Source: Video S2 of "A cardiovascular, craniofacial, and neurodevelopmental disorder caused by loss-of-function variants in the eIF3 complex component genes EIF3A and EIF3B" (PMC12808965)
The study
The authors describe people with variants in EIF3A or EIF3B, which encode subunits of the eIF3 translation initiation complex. They make CRISPR-Cas9 zebrafish mutants in the orthologous genes eif3s10 and eif3ba and examine their development, including the heart.

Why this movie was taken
It is one of a set of three used to look at heartbeat and blood circulation in live embryos at 3 days post-fertilization: one wild type, one eif3s10−/− and one eif3ba−/−. This one is most likely the eif3s10 homozygous mutant. Blood is visualized by the Tg(gata1:dsRed) reporter, shown here in greyscale (bright = dsRed fluorescence). It is a single panel showing a whole embryo under a fluorescence zoom microscope. Scale bar 200 µm. No clock is printed, and the frame interval of this movie is not stated.

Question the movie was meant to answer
Does the labelled blood move, where in the embryo, and in what pattern over time, and is any heartbeat visible?

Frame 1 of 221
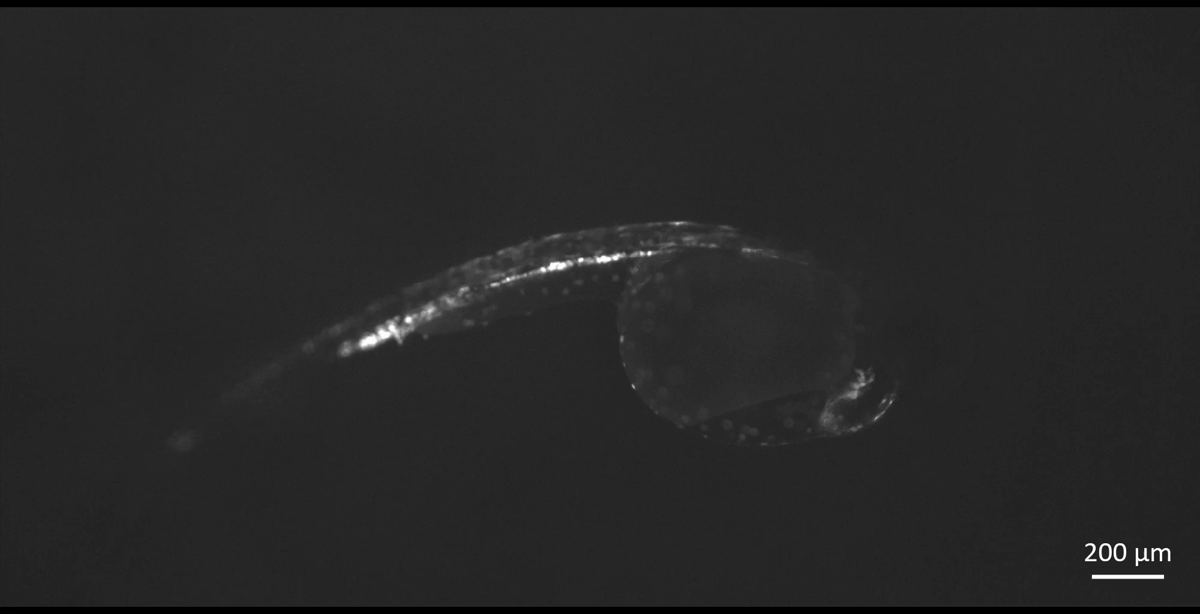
This is a zebrafish embryo at 3 days post-fertilization, in which gata1:dsRed marks primitive red blood cells. These cells arise mainly in the intermediate cell mass of the trunk. Normally the heart then drives them through the aortic arches and down the dorsal aorta. They return by the caudal and posterior cardinal veins, then cross the yolk in the common cardinal veins to reach the heart. eIF3 helps load mRNA onto the small ribosomal subunit, so losing a subunit could impair growth and organ formation broadly, including the heart. The movie asks whether this embryo, probably eif3s10−/−, pumps its blood.

The embryo has made erythroid cells, since dsRed-bright cells fill the axial vessels of the trunk, but their distribution is uneven. They are packed most densely toward the start of the tail, while the tail beyond is dim, partly because it lies out of focus. Only scattered signal lines the yolk margin, and a brighter patch sits at the head end, possibly in or near the heart. The trunk curves over a large yolk, and the dim space beneath it may be a swollen pericardium. This pattern suggests pooling from weak flow, but one still frame cannot distinguish stalled blood from moving blood or show a heartbeat.

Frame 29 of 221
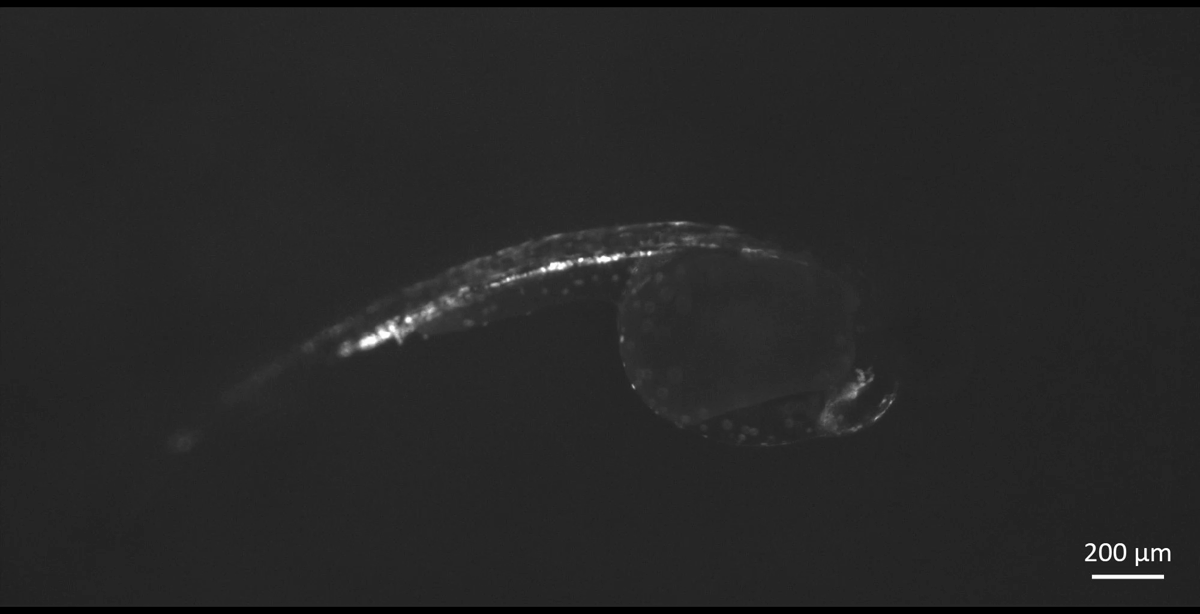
The heart of this embryo beats, but the erythroid cells in the trunk do not circulate. The labelled patch at the head end settles into its resting shape over the first few frames, then contracts fully once, at about frames 19-20, and relaxes again by about frame 24. Its middle is drawn into a shorter, broader clump and bowed away from the yolk by several micrometres, while the neighbouring arc stays put. The patch therefore probably consists of red cells inside or against the heart tube, moved by its wall.

The beat sends nothing into the body. The uneven clumps along the axial vessels and the dense pool toward the start of the tail keep the same positions and outlines throughout, which flowing blood would reshuffle.

The embryo has therefore made red cells and has a contracting heart, but either the stroke is too weak or the vessels do not connect. The stillness of the trunk cannot separate these causes, nor show how loss of eIF3 would produce them.

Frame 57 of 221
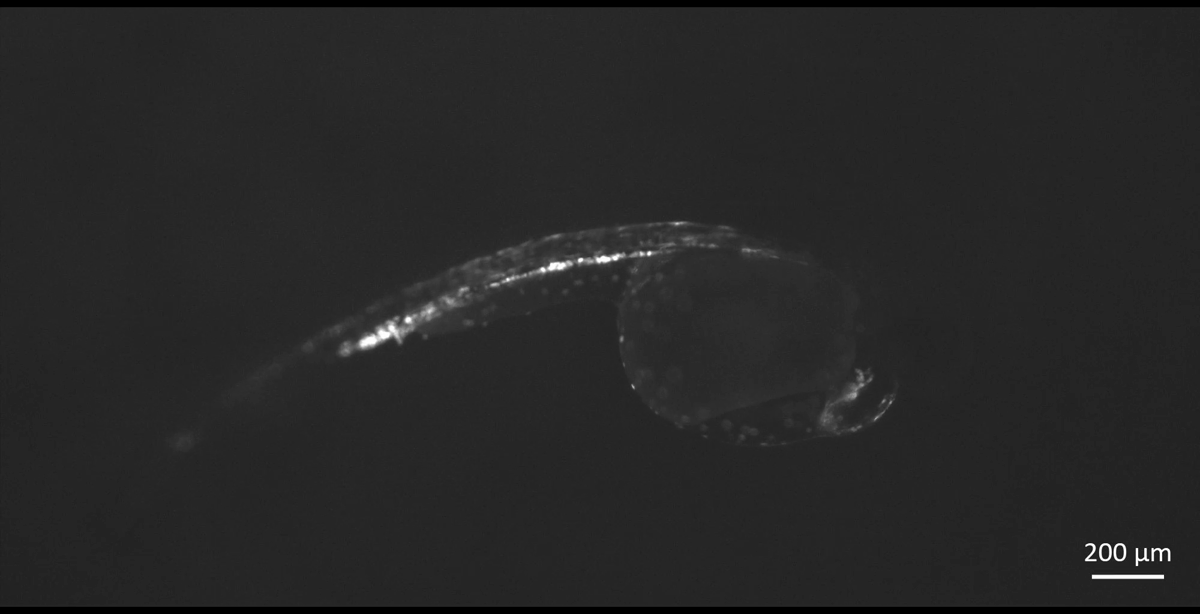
Blood in the trunk remains stalled while the heart beats again. The patch at the head end goes through a second complete contraction, greatest at about frame 40, roughly 21 frames after the first, and a third is beginning as the interval ends. Between beats it rests in the same slender form. The thin labelled arc beside it does not move, so this is local deformation of the heart and not drift of the embryo.

The dsRed-labelled erythroid cells in the axial vessels keep the same clumps and gaps through the beat, including the dense pool near the start of the tail, and none visibly leave it for the yolk or the dim tail. A brief pause between pulses cannot explain this, because the heart contracts and still no pulse arrives.

Faint, separate spots over the yolk and ventral trunk are equally fixed. Their scatter outside obvious vessels suggests some may be skin cells or autofluorescence rather than blood, so they are poor evidence for circulation across the yolk.

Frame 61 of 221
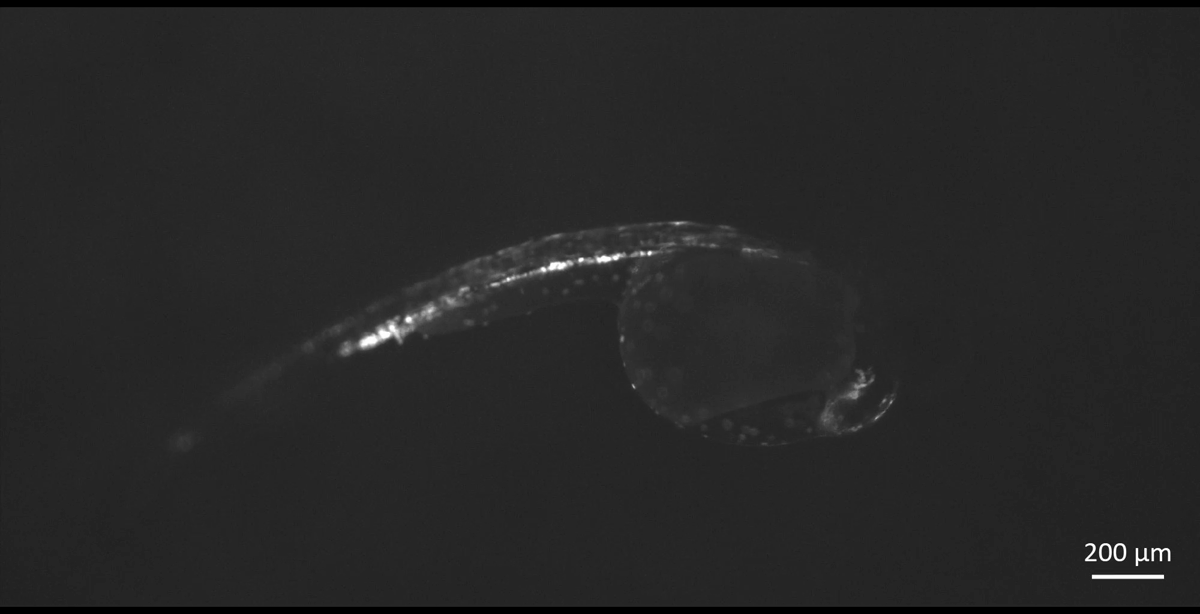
The heart is contracting during these consecutive frames, and the erythroid cells in the trunk do not respond. The contraction, already under way at the start, draws the middle of the labelled patch at the head end into a compact clump and reaches its greatest extent at about frames 60-61. The thin arc beside it stays put. This is the third contraction, again about 20 frames after the one before, so it belongs to a rhythm and is not chance flicker.

The axial clumps and the pool near the start of the tail keep their positions from one frame to the next, so no pulse of blood reaches the trunk vessels even at full contraction. Because no frames are skipped here, flow hidden between samples is an unlikely explanation. In other zebrafish mutants, hearts that contract weakly can fail to generate any circulation [PMC406391]. The same may apply here, though blocked or unconnected vessels would also leave the trunk still.

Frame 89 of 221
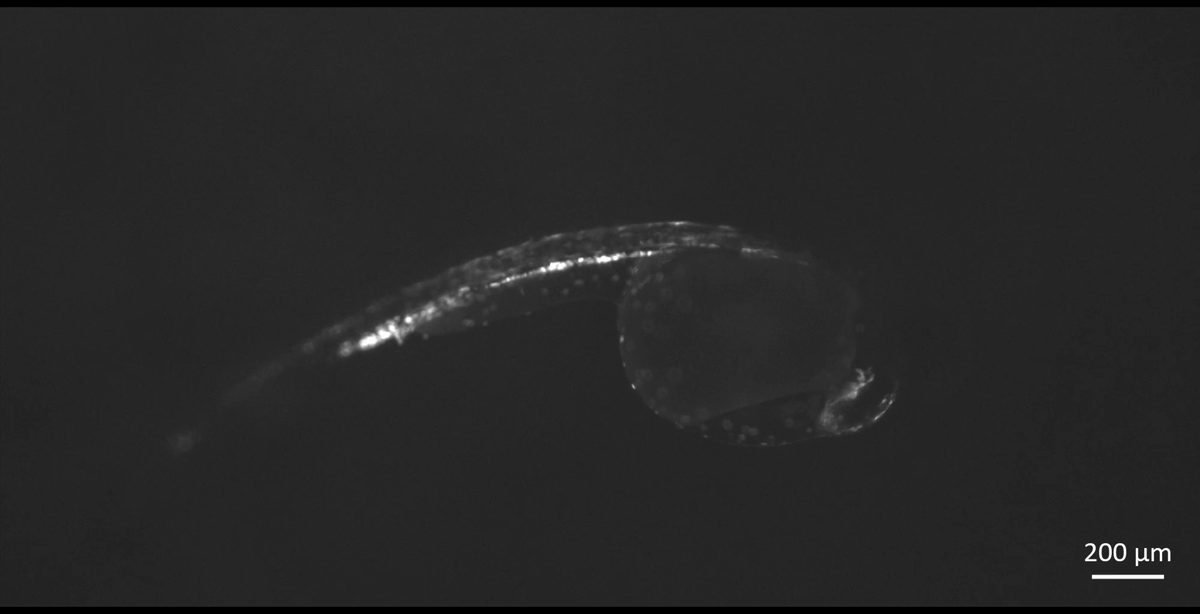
The heart relaxes, rests and beats again, while the embryo's blood remains stalled in the trunk. The labelled patch at the head end regains its slender form within about five frames, rests, contracts a fourth time at about frame 81, and is at rest again by the end. The beats are still about 21 frames apart. The arc beside the patch holds its position.

The erythroid cells keep the same clumps and gaps along the axial vessels, and the pool near the start of the tail neither drains nor grows across the whole cycle. One full beat therefore moves no visible blood down the body.

In normal zebrafish, circulation begins at about one day, so blood should be moving well by 3 days. Zebrafish embryos without flow can nevertheless survive for several days [PMC7554775], because enough oxygen diffuses into so small a body. This embryo is evidently alive, since its heart contracts. Whether the stroke is too weak or the vessels do not connect remains unresolved.

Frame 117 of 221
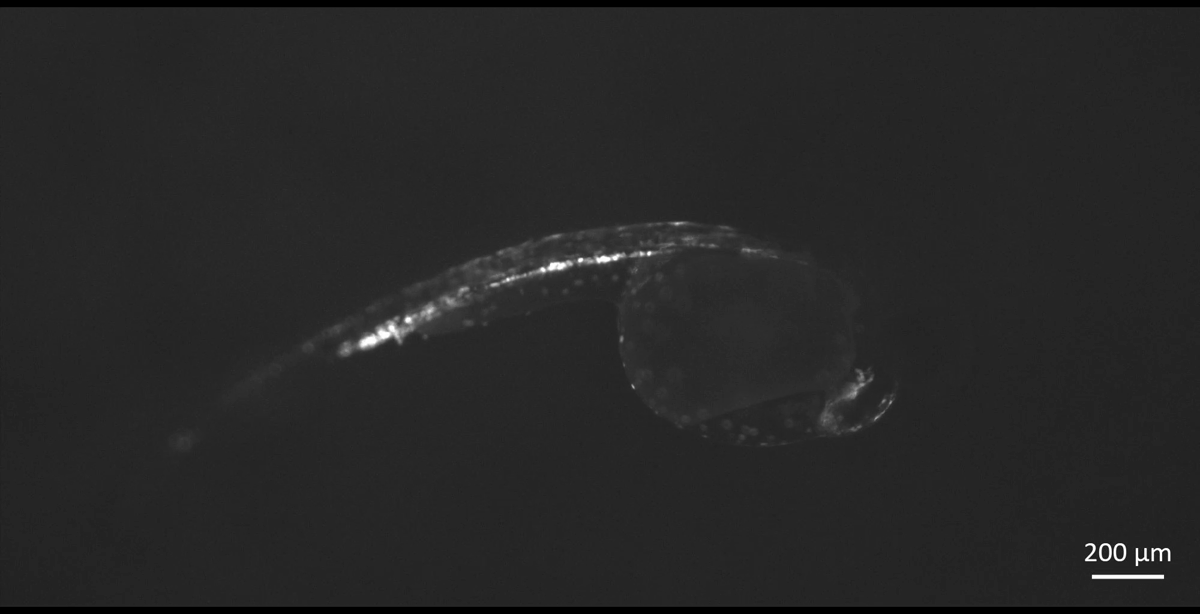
The heart beats once more, and the embryo's blood is still not circulating. The labelled patch at the head end contracts at about frame 103, again about 21 frames after the previous beat, and has returned to its resting shape well before the interval ends. It looks the same at the start and end only because both fall in the rest phase.

The erythroid cells in the trunk keep the same order of clumps and gaps, and the pool near the start of the tail neither shifts nor releases cells. Their signal falls by only about 1%, so slight photobleaching explains this better than cells leaving the vessels.

The patch regains its forked tip and its earlier form after the beat, so its cells are neither ejected nor visibly replaced. The heart therefore squeezes the labelled cells it holds without driving them onward. That fits a stroke with little or no effective output, but an obstructed outlet or unconnected vessels could also hold these cells in place.

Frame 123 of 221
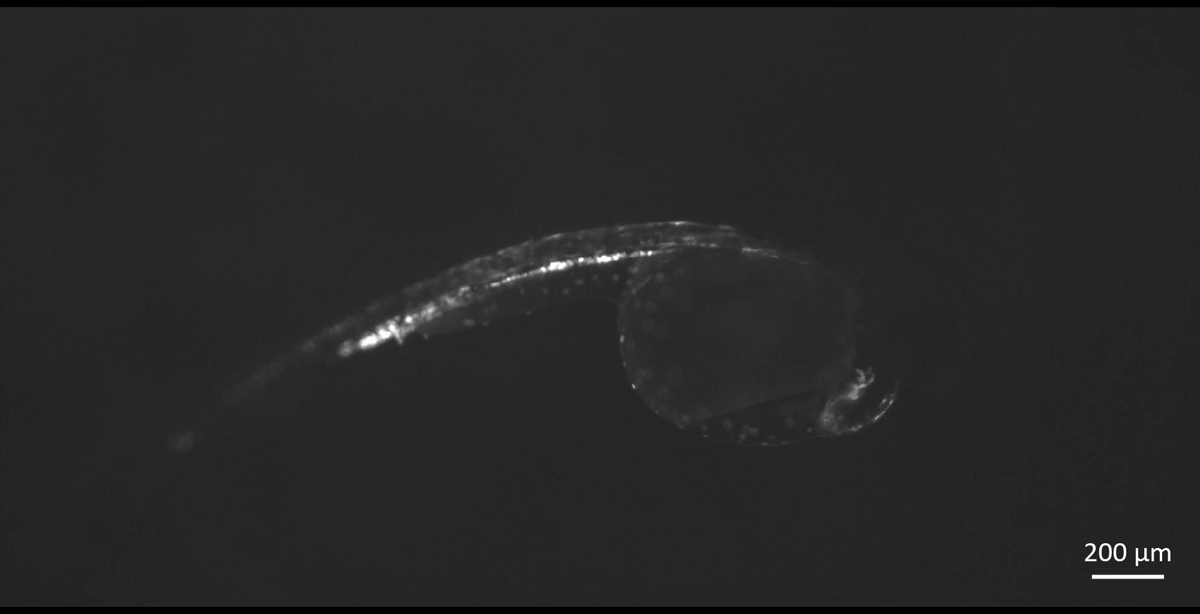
The heart contracts over these frames, moving almost from rest to full contraction. The middle of the dsRed-labelled patch at the head end changes from a slender diagonal streak to a shorter, broader clump below the forked tip. The movement begins at the end of the patch nearest the ventral heart base and spreads toward the fork over a few frames, as a travelling contraction would. The labelled material shifts by up to about 7 µm toward the arc. The beaded arc itself stays in place, so neither drift nor a general focus change explains this.

If the ventral base is the inflow end, which is likely but unlabelled, the wave runs in the normal direction, from inflow to outflow. It resembles the peristalsis-like beat of a simple heart tube.

The axial clumps and the pool near the start of the tail show no answering pulse. The contraction is therefore real but produces no visible trunk flow, through either weak force or a blocked or unconnected path.

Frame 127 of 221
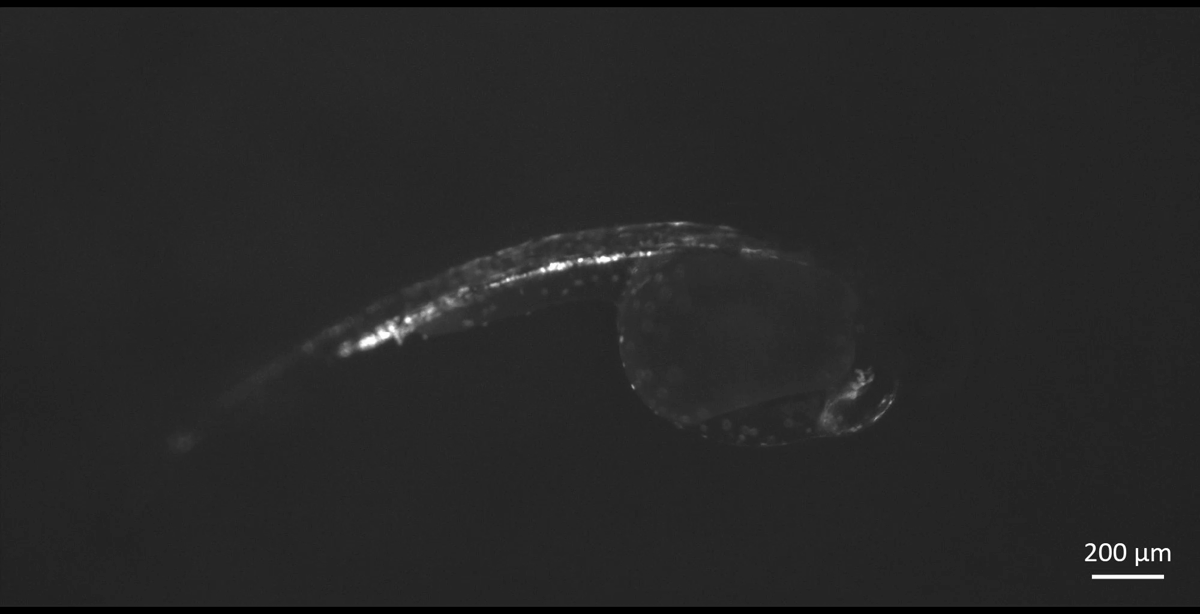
The heart passes its peak of contraction and relaxes, while the blood in the trunk remains stalled. The labelled patch is most compact at about frames 123-124, and by the end of the interval it has recovered most of its slender resting shape. The change seen just before therefore reverses within a few frames, as a heartbeat does and a slow settling of trapped cells or a tilt would not.

Above the yolk, the erythroid cells form a broken column, with a short labelled stretch separated from the cells behind it by an unchanging gap. Flow should move or close such a gap, so its persistence through the beat supports stasis, but does not show whether the vessel itself is interrupted.

Many spots over the yolk are fixed and ring-like, and look larger than single red cells. Even allowing for blur, this strengthens the guess that they are skin cells or autofluorescence. Similar rings cover the yolk in the wild-type companion movie.

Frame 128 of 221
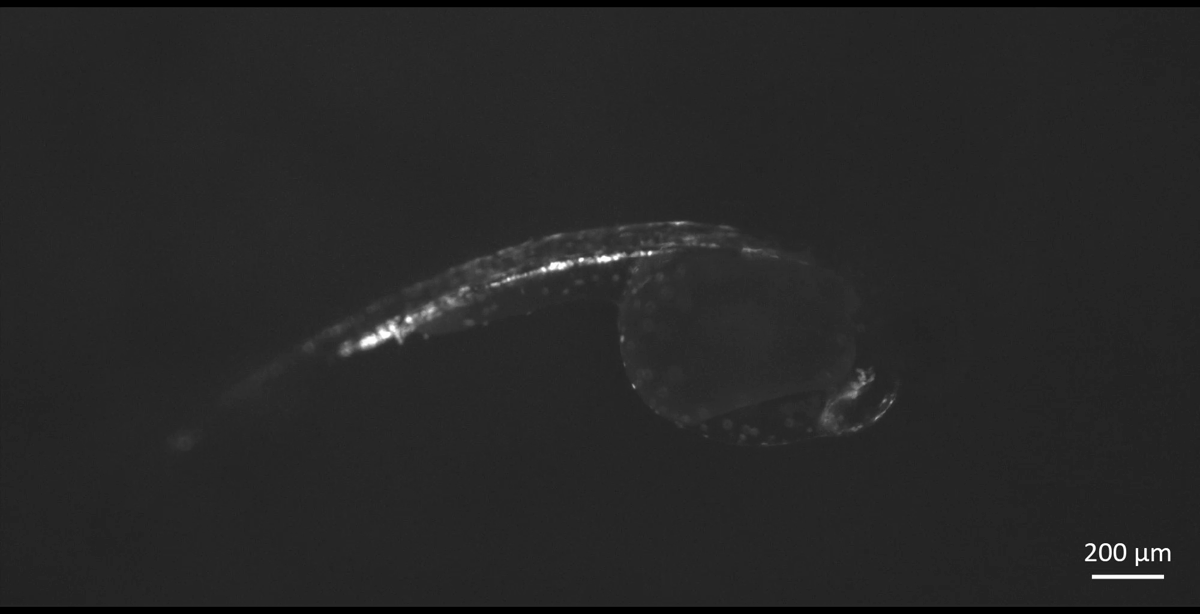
The heart completes most of the rest of its relaxation across this single step, with the labelled patch at the head end easing back toward its slender shape. The red cells in the trunk stay where they are, with no sign of a pulse.

The test here is close to the single-cell level. Between the front clumps and the tail-side pool, the erythroid cells thin to a narrow, beaded file, and its beads keep their order and spacing. The short ventral spur on the pool also stays put. Any shift is tiny and shared by the trunk and yolk margin, so it is drift of the embryo or stage rather than movement of blood within a vessel. One step of unknown duration could still miss very slow flow.

The pool lies near the end of the yolk extension, close to where the posterior blood island and caudal vein plexus form. Its cells have therefore probably accumulated or remained near a site of blood formation because little flow carries them away.

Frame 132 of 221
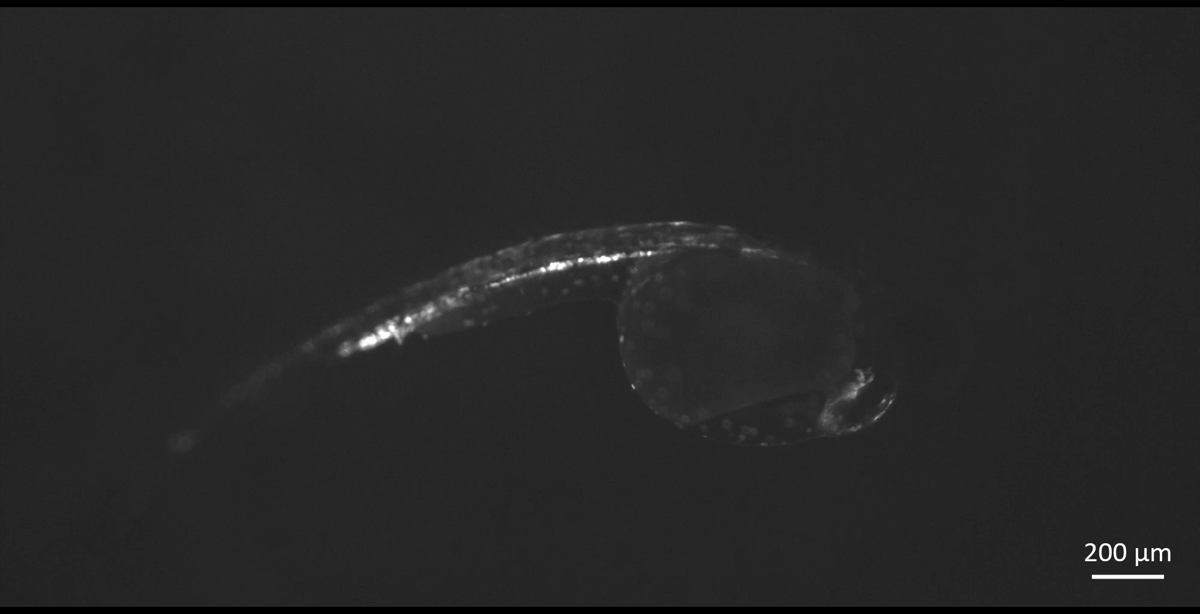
The heart settles into the rest phase between beats, and the red cells in the trunk remain stalled. The labelled patch at the head end has recovered its resting form, with a slender middle below the forked tip, and changes little more over these consecutive steps.

The file of red cells stays fixed. Its beads keep their order and spacing, the dark break between the file and the tail-side pool neither fills nor moves, and the pool keeps its ventral spur.

The erythroid cells do not rock back and forth, though little rocking is expected while the heart is at rest. The more telling fact is that they also kept still through the contraction just before. In a fish whose heart beats strongly against a blocked circuit, trapped cells near the pump often jiggle with each beat, although that motion may fade before it reaches the trunk. The stillness therefore fits a weak stroke slightly better, without excluding unconnected vessels.

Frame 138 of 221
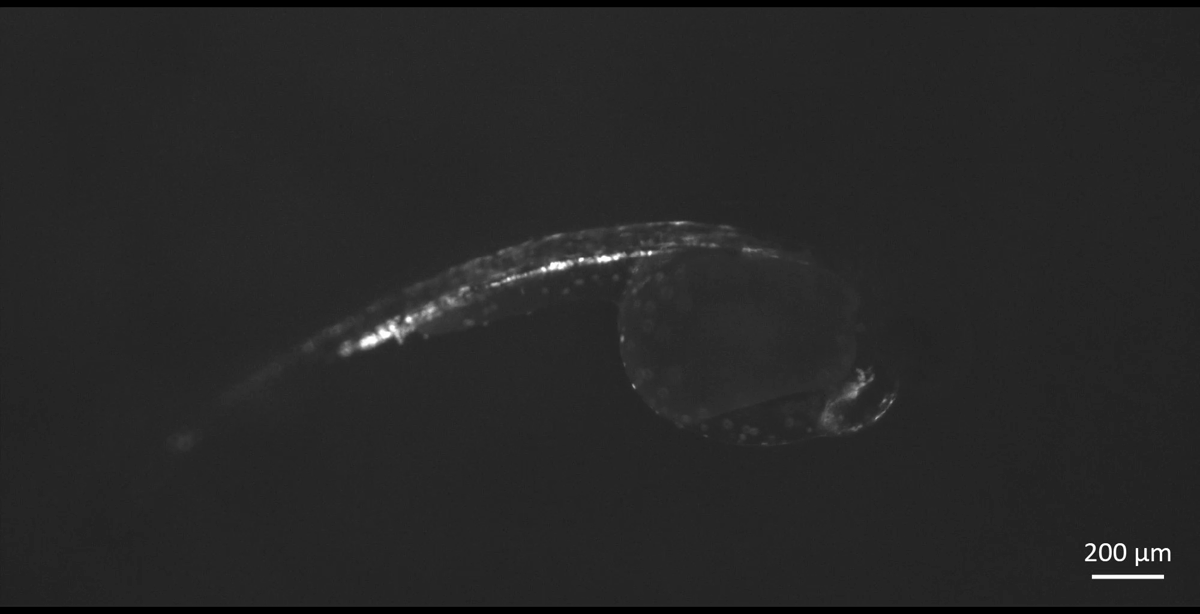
The red cells stay stalled through six more consecutive steps, and the heart is in the pause between beats. The clumps, the beaded file and the ventral spur on the tail-side pool all hold their places, and the labelled patch at the head end keeps its resting shape.

The erythroid cells occupy little of the vascular tree. They lie mainly in one axial column that ends near the start of the tail. In the wild-type companion movie, moving red cells instead trace a separate artery and vein nearly to the tail tip, as well as vessels in the head and over the yolk. The dimmer mottling above the column here is fixed and irregular, so it is probably skin cells or background signal rather than perfused vessels. No dorsal branches are traced by red cells, but the wild-type movie shows no clear intersegmental pattern either, so that absence says little.

This restricted distribution fits cells that never dispersed from the trunk and tail axis. Because gata1:dsRed does not mark vessel walls, empty vessels could be present, and the choice between a weak pump and unconnected vessels remains open.

